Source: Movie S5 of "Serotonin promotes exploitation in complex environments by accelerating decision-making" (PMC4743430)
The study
The authors film worms reaching newly found bacterial food and test what serotonin signalling and the individual serotonergic neuron types do in locomotion and foraging.

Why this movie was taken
It is an example of calcium imaging in NSM, a serotonergic neuron type of the pharynx, in a freely crawling first-day adult. NSM expresses the calcium indicator GCaMP3.0 (greyscale, brighter when calcium rises) in a lite-1 mutant background, which avoids innate responses to blue light. The worm was kept off food for 1-2 h, then placed at the centre of a ring-shaped bacterial lawn on agar; the paper says lawn edges are visible and sharp. Single view; the Methods give 10x and 5 frames per second for this type of recording. The printed clock, apparently min:s, runs from -00:33 to 01:17; zero is probably the time of reaching the lawn edge, as in the paper's plots, but this is not stated for the movie. No scale bar.

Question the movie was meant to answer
Does the GCaMP signal in NSM change around the time the worm meets the food, and if so, when and for how long?

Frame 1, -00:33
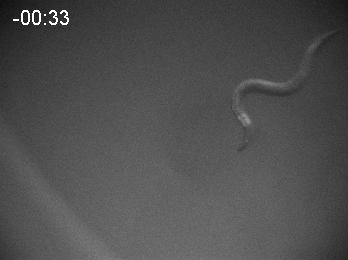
A food-deprived adult is crawling on bare agar, and the question is whether its NSM neurons respond when it reaches bacteria. NSM is a left-right pair of serotonergic neurons in the anterior bulb of the pharynx, the muscular pump that draws in bacteria. Other work shows that NSM has thin endings along the pharyngeal lumen, placing it well to sense ingested food, and releases serotonin from its processes (PMC2375884, PMC12425002). Serotonin promotes feeding and slows locomotion, helping a hungry worm stay on food. GCaMP3.0 reports calcium, an indirect measure of NSM activity; it does not show serotonin release itself.

The worm is still off the obvious food. Its body holds the deep sinusoidal bends of crawling, with the tapered tail trailing and the head well short of the broad, diffuse bright band that is probably the lawn's thick margin. Thinner bacteria could extend nearer the worm, but no sharp edge is clear. NSM appears to be at low calcium: the head is dark, with at most a faint speck where the pharynx should lie. The bright patch farther back sits near where the pharynx meets the intestine, too posterior for NSM, so it is probably the front of the gut, bright from autofluorescence or stray reporter expression. One frame cannot give crawling speed.

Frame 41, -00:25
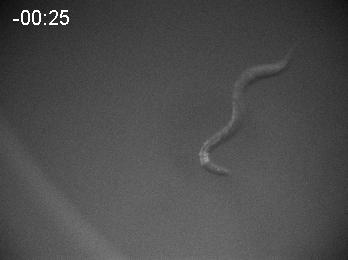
The hungry worm keeps crawling forward over bare agar, and NSM stays at a low, baseline-like signal. Its head swings to one side and then back, ending bent away from the probable lawn. The body follows through the bends the head began: the large mid-body bend stays almost fixed on the agar while the body slides through it. This is normal sinusoidal crawling, in which alternating dorsal and ventral muscle contractions push against the agar groove. The worm advances roughly a quarter of its body length in about 8 s, with no reversal visible.

The head has not reached the lawn. A faint point in the pharyngeal region, possibly NSM, comes and goes as the head bends, and shows best once the head is bent away from the lawn. Most of the head brightens with it, so rotation or focus could explain the change; there is no lasting rise. The bright patch travels with the body at the same anatomical position and stays bright, which supports its being gut. Searching movement alone therefore brings no clear NSM activation here.

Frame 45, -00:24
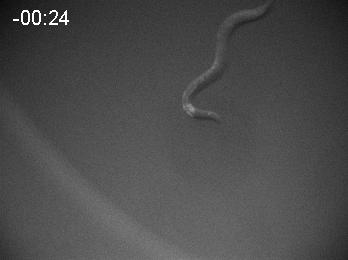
The worm stays in forward searching and begins its next head swing, while NSM remains at a low signal. In just under a second, the nose starts to curl back against the existing neck bend, toward the side where the probable lawn lies. Behind it, the body slides a little forward through the bend, so that the gut patch, which was at its apex, now lies just past it. The head thus sets up the next bend for the body to follow. Most of the apparent jump is tracking, because the lawn margin shifts too; the worm comes little closer to it.

The faint point in the head is now easier to see, at a position plausible for the anterior pharyngeal bulb, so it is probably NSM's resting GCaMP signal. It does not brighten steadily, and the straighter head may simply show it better. With the head still clear of the margin, there is no sign yet of food-linked activation.

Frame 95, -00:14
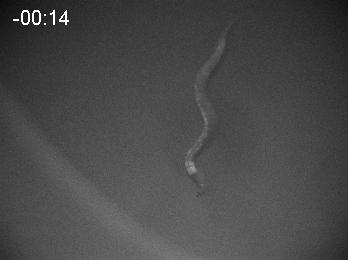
The worm completes one more head-swing cycle as it searches forward, and this carries it toward food without clearly activating NSM. The nose curl seen starting earlier becomes a full bend toward the probable lawn, held for a few seconds, and then the head swings back the other way. The neck and mid-body slide through that same bend in turn. This fits a contraction wave passing from head to tail, probably through stretch-sensitive motor neurons, as known from other work. The worm gains about a third of a body length in 10 s, with no reversal visible, and roughly halves the gap to the bright margin. Its body ends in shallower bends.

NSM's probable resting signal shows as one or more faint specks that come and go with head posture, with no sustained rise, so bending or focus could explain them. Approach alone, including any odour from the bacteria, therefore gives no detectable NSM response so far.

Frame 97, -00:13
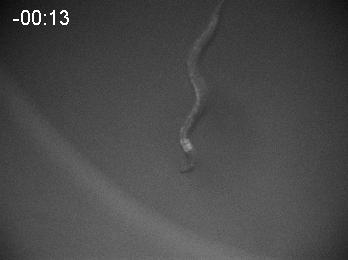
The worm starts its next head swing, again toward the probable lawn, while NSM stays at its low signal. In less than half a second the nose, which was only starting to turn before, folds into a sharp hook, while the neck just behind it still holds the opposite bend. Head and neck muscles have many separately innervated segments, so the head can begin a new bend before the neck finishes the previous one. Behind it the body slides only slightly forward through its bends, so much of its apparent shift is tracking. The nose still lies clear of the bright margin, and the gap hardly changes.

The faint speck thought to be NSM becomes harder to see as the head curls, while the gut patch stays bright. With no matching behavioural change, this probably reflects the head rotating or shifting focus more than a real fall in calcium. Turning the nose toward food therefore brings no detectable NSM rise.

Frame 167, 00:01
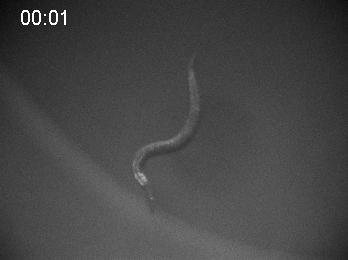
The hungry worm reaches the inner margin of the probable lawn and slows abruptly, while NSM is still at its pre-food level. The nose hook opens into a full head bend toward the lawn side, then the head swings back and leads the neck through a new bend, bringing the nose to the bright band in the last second or two before the clock reads zero. This supports reading zero as food encounter and the band as the lawn's thick edge.

The body keeps its approach speed until about -00:02, covering about two fifths of its length along its path in roughly 11 s. It then slows several-fold within about a second, as the nose touches the band, and hardly changes posture afterwards. It advanced faster than this in every comparable stretch off food, so this is slowing at the lawn edge rather than an ordinary pause, and so quick a change suggests sensing of bacteria on contact.

A small point in the pharyngeal region, ahead of the gut patch and probably NSM, becomes more distinct as the head nears the margin. It is no brighter than the specks seen each time the head bent away from the lawn during approach, so posture can explain it. If NSM needs ingested bacteria, any strong rise should follow contact.

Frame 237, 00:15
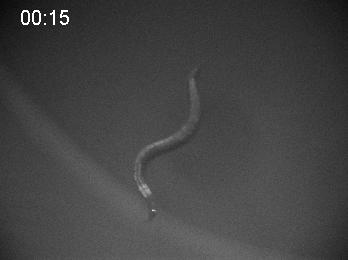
NSM now becomes clearly active, within seconds of the worm reaching the lawn margin, while the worm has nearly stopped. The pharyngeal point exceeds anything seen off food from about 00:02, is halfway up by about 00:06, and peaks at about 00:10-00:14, roughly three times as bright as its brightest specks before contact. It stays bright as the nose shifts from side to side, while the gut patch changes only modestly and without the same time course. Posture or focus alone is therefore an unlikely explanation, and calcium has probably risen in NSM.

The body creeps forward less than a tenth of its length in 14 s, compared with about a third in 10 s during approach. The nose enters the margin with small head movements, but no large bends travel down the body, so the slowing that began at contact persists.

The slowing came about 3 s before NSM's visible rise, so another signal probably starts it. ADF, a chemosensory serotonergic neuron described as active before the lawn edge in a companion movie of this study, is one candidate. Texture-sensing dopamine neurons are another, although in one study of well-fed worms dopamine-deficient mutants still slowed on entry (PMC13401234). Serotonin from NSM could then help sustain the slow state. The gradual rise fits sensing of ingested bacteria, though pharyngeal pumping cannot be resolved here.

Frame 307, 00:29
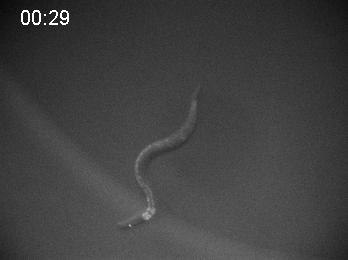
NSM stays active as the worm brings its head into the lawn, so the response is sustained rather than a brief contact signal. The pharyngeal point dims by about a third at 00:17-00:18, just as the head swings, and changes from an elongated to a rounder spot. So quick a step, together with the head movement, suggests that rotation or focus contributes, perhaps because the two cells of the pair overlap differently, although some calcium decline is possible. From 00:19 to 00:29 the point holds steady at about twice the brightness of its pre-food specks, through a sharp head bend from about 00:22.

The worm remains slow but is not paralysed. It creeps forward about an eighth of its length in 14 s, with the most noticeable step at 00:19-00:22, as the head folds over past the thick margin. The bend then stays near the pharynx-intestine junction instead of travelling down the body. Persistent NSM activity fits continuing ingestion. Serotonin, known from other work to slow worms partly through the MOD-1 chloride channel (PMC9882198), probably helps hold this state.

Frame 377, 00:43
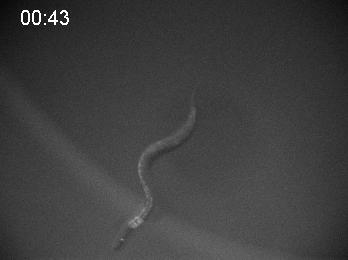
NSM still reports food-linked activity, but its signal now falls steadily while the worm stays in slow, on-food movement. The pharyngeal point starts to dim at about 00:31 and has lost nearly half its brightness by 00:43, though it is still visible. The gut patch dims by less than a fifth over the same time, so uneven illumination, focus or bleaching could explain part of the drop but probably not all. Calcium is probably easing, through adaptation or less ingestion. In other work NSM activity scales with food density (PMC9882198), so the head's move from the thick margin into thinner lawn might also contribute.

The worm creeps forward less than a tenth of its length in 14 s. Its head gradually sweeps out of the sharp bend, mostly by 00:38, and now points farther into the lawn side. The body slides through the bend, moving it from near the pharynx-intestine junction into the anterior intestine; the bend wave therefore still travels, only very slowly. The worm does not speed up as NSM dims, perhaps because serotonin's effects outlast the calcium peak, or because other food-sensing pathways also maintain slowing.

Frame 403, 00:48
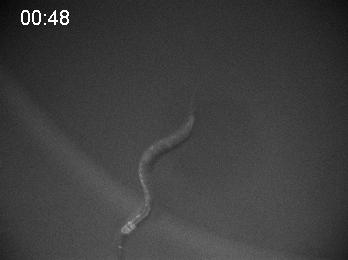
NSM stays only weakly bright while the worm keeps easing into the lawn, now with a new head bend. The pharyngeal point persists but varies, with no return to the strong signal seen before 00:33. The gut patch remains bright, so general bleaching is a weaker explanation for NSM's dimming. The head now lies near the dim edge of the view, however, so the size of any calcium decline remains uncertain. NSM calcium has probably eased from its peak without clearly returning to baseline.

From about 00:44 the head swings away from its straight line with the neck, leaving a bend just ahead of the gut patch by 00:48. The body advances about a twentieth of its length in 5 s, perhaps slightly faster than before but still well below its approach speed. Residual NSM activity and lasting serotonin action could hold this slow state, although other food-sensing pathways could do so too.

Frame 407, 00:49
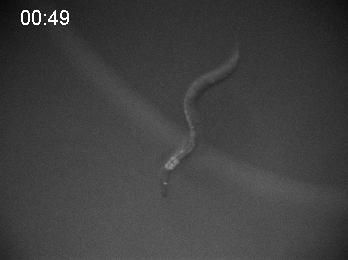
NSM is still detectable, slightly above its usual pre-food level, and the worm stays in its slow, on-food posture. The large shift over this second is almost all tracking: the margin moves with the worm, the body bends keep their shape, and the bend just ahead of the gut patch hardly changes. Any forward creep is too small to judge.

Re-centring does help to read NSM. With the head away from the edge of the view, the pharyngeal point stands out as a small, compact spot against the dark head, but it is little brighter than before and less than half its peak at 00:10-00:14. Some of the weakness at 00:48 may therefore have been a matter of view, but most of the dimming since the peak remains. A small real rise within this second cannot be excluded.

The head and anterior gut, roughly a third of the body, now lie past the thick margin in what is probably the lawn interior. Persistent NSM signal there fits continued feeding, although pumping is not resolved.

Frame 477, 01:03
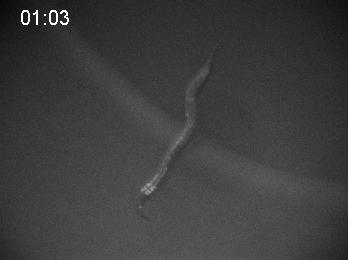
The worm begins to leave its near-stationary state and crawls deeper into the lawn, while NSM's signal slips back toward its pre-food range. Until about 00:53 it hardly advances. From about 00:56 the head makes larger swings, bending sharply to one side by 00:58 and hooking back by 01:03. The body slides through its bends, which become shallower. The worm gains about a fifth of its length in 14 s, mostly in the second half. Its average speed stays below the approach rate, although a burst at about 01:01-01:03 comes close to it. About half the body is now past the margin.

The NSM point recovers slightly at about 00:50-00:53, while the worm is almost still, then fades as the worm starts to move. From about 00:57 it is no brighter than the brightest pre-food specks, while the gut patch stays bright. Calcium is probably easing, but the head swings make posture or focus an alternative. Declining serotonin release could loosen the hold on locomotion; equally, an on-food worm normally alternates slow feeding with short movements, so the timing alone does not show cause. NSM's signal has been clearly raised for about 55 s.

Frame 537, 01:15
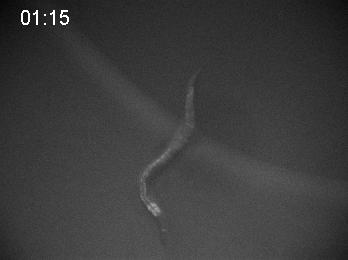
NSM's signal declines to its pre-food range, and the worm crawls deeper into the lawn in short bursts rather than returning to steady crawling. The hook in the head opens by 01:05 as the body steps forward. The worm then nearly pauses until about 01:11, with a bend held around the gut patch, before advancing again and sliding through that bend, which shifts back into the anterior intestine. The total gain is about a seventh of a body length in 12 s, so the burst before 01:03 does not lead back to steady crawling.

The NSM point is distinct at 01:05, then fades to a faint speck by 01:15, even with the head fairly straight. It is now about a quarter of its early peak and no brighter than the specks seen during approach, while the gut patch stays bright. This makes bending alone a weaker explanation for dimming, though focus or bleaching of the reporter could contribute. Calcium has probably eased close to its resting level. Slow movement nonetheless persists, so it does not track NSM brightness closely; lingering serotonin or other food-sensing pathways may maintain it.

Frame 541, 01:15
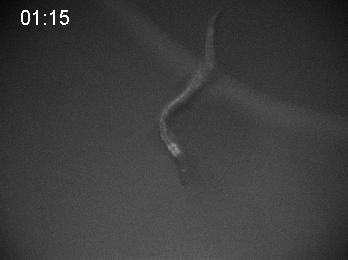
NSM stays at its low signal, now within the pre-food range, and the worm shows no clear behavioural change over less than a second. The lawn margin shifts together with the body, and the bends behind the gut patch and near the margin keep their shape, so almost all the apparent movement is tracking; any forward creep is too small to judge. The head remains fairly straight, with no new swing.

The re-centred view gives a useful check. Moving the head away from the edge of the view leaves the NSM point as the same faint speck in the pharyngeal region. Its dimness at 01:15 is therefore not simply an effect of lying near the edge, which supports a real easing of calcium from the early peak. The gut patch and head blur slightly during the stage move, so a further small drop cannot be read. Calcium may be back at its pre-food level, but bleaching of the reporter and the variable pre-food specks prevent certainty.

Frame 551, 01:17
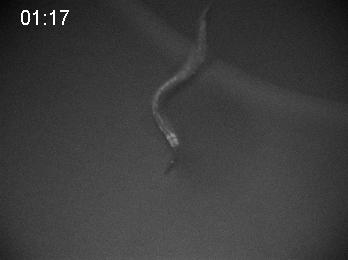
The worm makes another short forward burst into the lawn while NSM stays at its low signal. The nose first turns sharply to one side; the neck then joins in, and the hook opens into a wider head bend. The bend behind the gut patch stays almost fixed on the agar as the body slides through it. The worm advances about a twentieth of its length in under 2 s, briefly not far below its approach speed, consistent with intermittent movement on food.

The NSM speck remains visible but faint through the swing, with no clear change accompanying the burst. Movement therefore need not require a further visible calcium fall, though a small one could be missed.

Across the movie, NSM shows no clear response during approach, rises from about 00:02, and is brightest at about 00:08-00:17. It holds about two thirds of that level to about 00:31, then declines to its pre-food range by about 00:57 and fades slightly further to the end. This supports a food-linked response in this worm, but does not show that NSM causes the slowing, which began before the rise.

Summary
NSM, a serotonergic neuron pair in the pharynx, becomes active as a food-deprived worm reaches bacteria and settles into slow movement. From -00:33 to about -00:02 the worm crawls forward over bare agar by sinusoidal bending, and NSM shows only a faint speck that comes and goes with head posture. The nose reaches the lawn's thick margin at about -00:02 to 00:00, and the worm slows several-fold within about a second. NSM GCaMP brightens from about 00:02, peaks at about 00:10-00:14 at roughly three times its brightest pre-food specks, drops to about two thirds at 00:17-00:18, holds until about 00:31, then declines. By about 00:57 it is within the pre-food range, though a faint point stays visible to 01:17. The worm creeps into the lawn, with intermittent bursts of movement from about 00:56; by the end most of its body is past the margin.

Other work shows that NSM senses ingested bacteria (PMC12425002) and that its serotonin slows worms, partly through MOD-1 (PMC9882198). The sequence fits NSM helping to sustain slowing, but ingestion, serotonin release and causation are not visible here. Because slowing comes first, another pathway, such as ADF or texture-sensing dopamine neurons, probably contributes to its start.

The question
Yes: NSM's signal changes within seconds of the worm reaching the probable lawn. It exceeds anything seen off food from about 00:02, is halfway up by about 00:06 and is brightest at about 00:08-00:17. It remains clearly raised for about 55 s, until about 00:56. The step down at 00:17-00:18 coincides with a head swing, so posture may exaggerate it; the decline after 00:31 is steadier and larger than any change in the gut patch. The final level is no higher than the pre-food specks, which fits a return close to baseline, but focus, illumination and bleaching of the reporter limit certainty. It is one worm, without a no-food control or a reference fluorophore.

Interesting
1. The worm slows as its nose touches the margin, about 3 s before NSM visibly rises. In every comparable 2-s stretch off food it advanced more than at this moment. Another food sensor probably starts the slowing; ADF, described as active before the lawn edge in a companion movie, is a candidate. Confidence is good for the order, low for the cause, and a small early NSM rise could be missed. Test: align speed and calcium in NSM and ADF across many encounters, in wild-type, *tph-1*, dopamine-deficient (*cat-2*) and NSM-silenced worms.

2. The worm stays slow while NSM dims after 00:31, and moves in bursts from about 00:56. Serotonin may outlast the calcium peak, or other pathways may hold the state. The dimming may reflect adaptation, or the head passing from the thick margin into thinner lawn, since NSM activity scales with food density (PMC9882198). I am fairly sure of the slowness and of the dimming, less sure how much of it is calcium. Test: add a calcium-insensitive reference fluorophore, image a serotonin sensor, silence NSM after the peak, and use lawns of uniform thickness.

3. The head keeps bending on food while bends travel only slowly down the body, as when one is held near the pharynx-intestine junction around 00:22-00:29. Food may restrain body-wave propagation more than head movement, allowing local sampling. Confidence is moderate for the pattern, low for its function. Test: track curvature along the body on and off food, including in *mod-1* mutants.

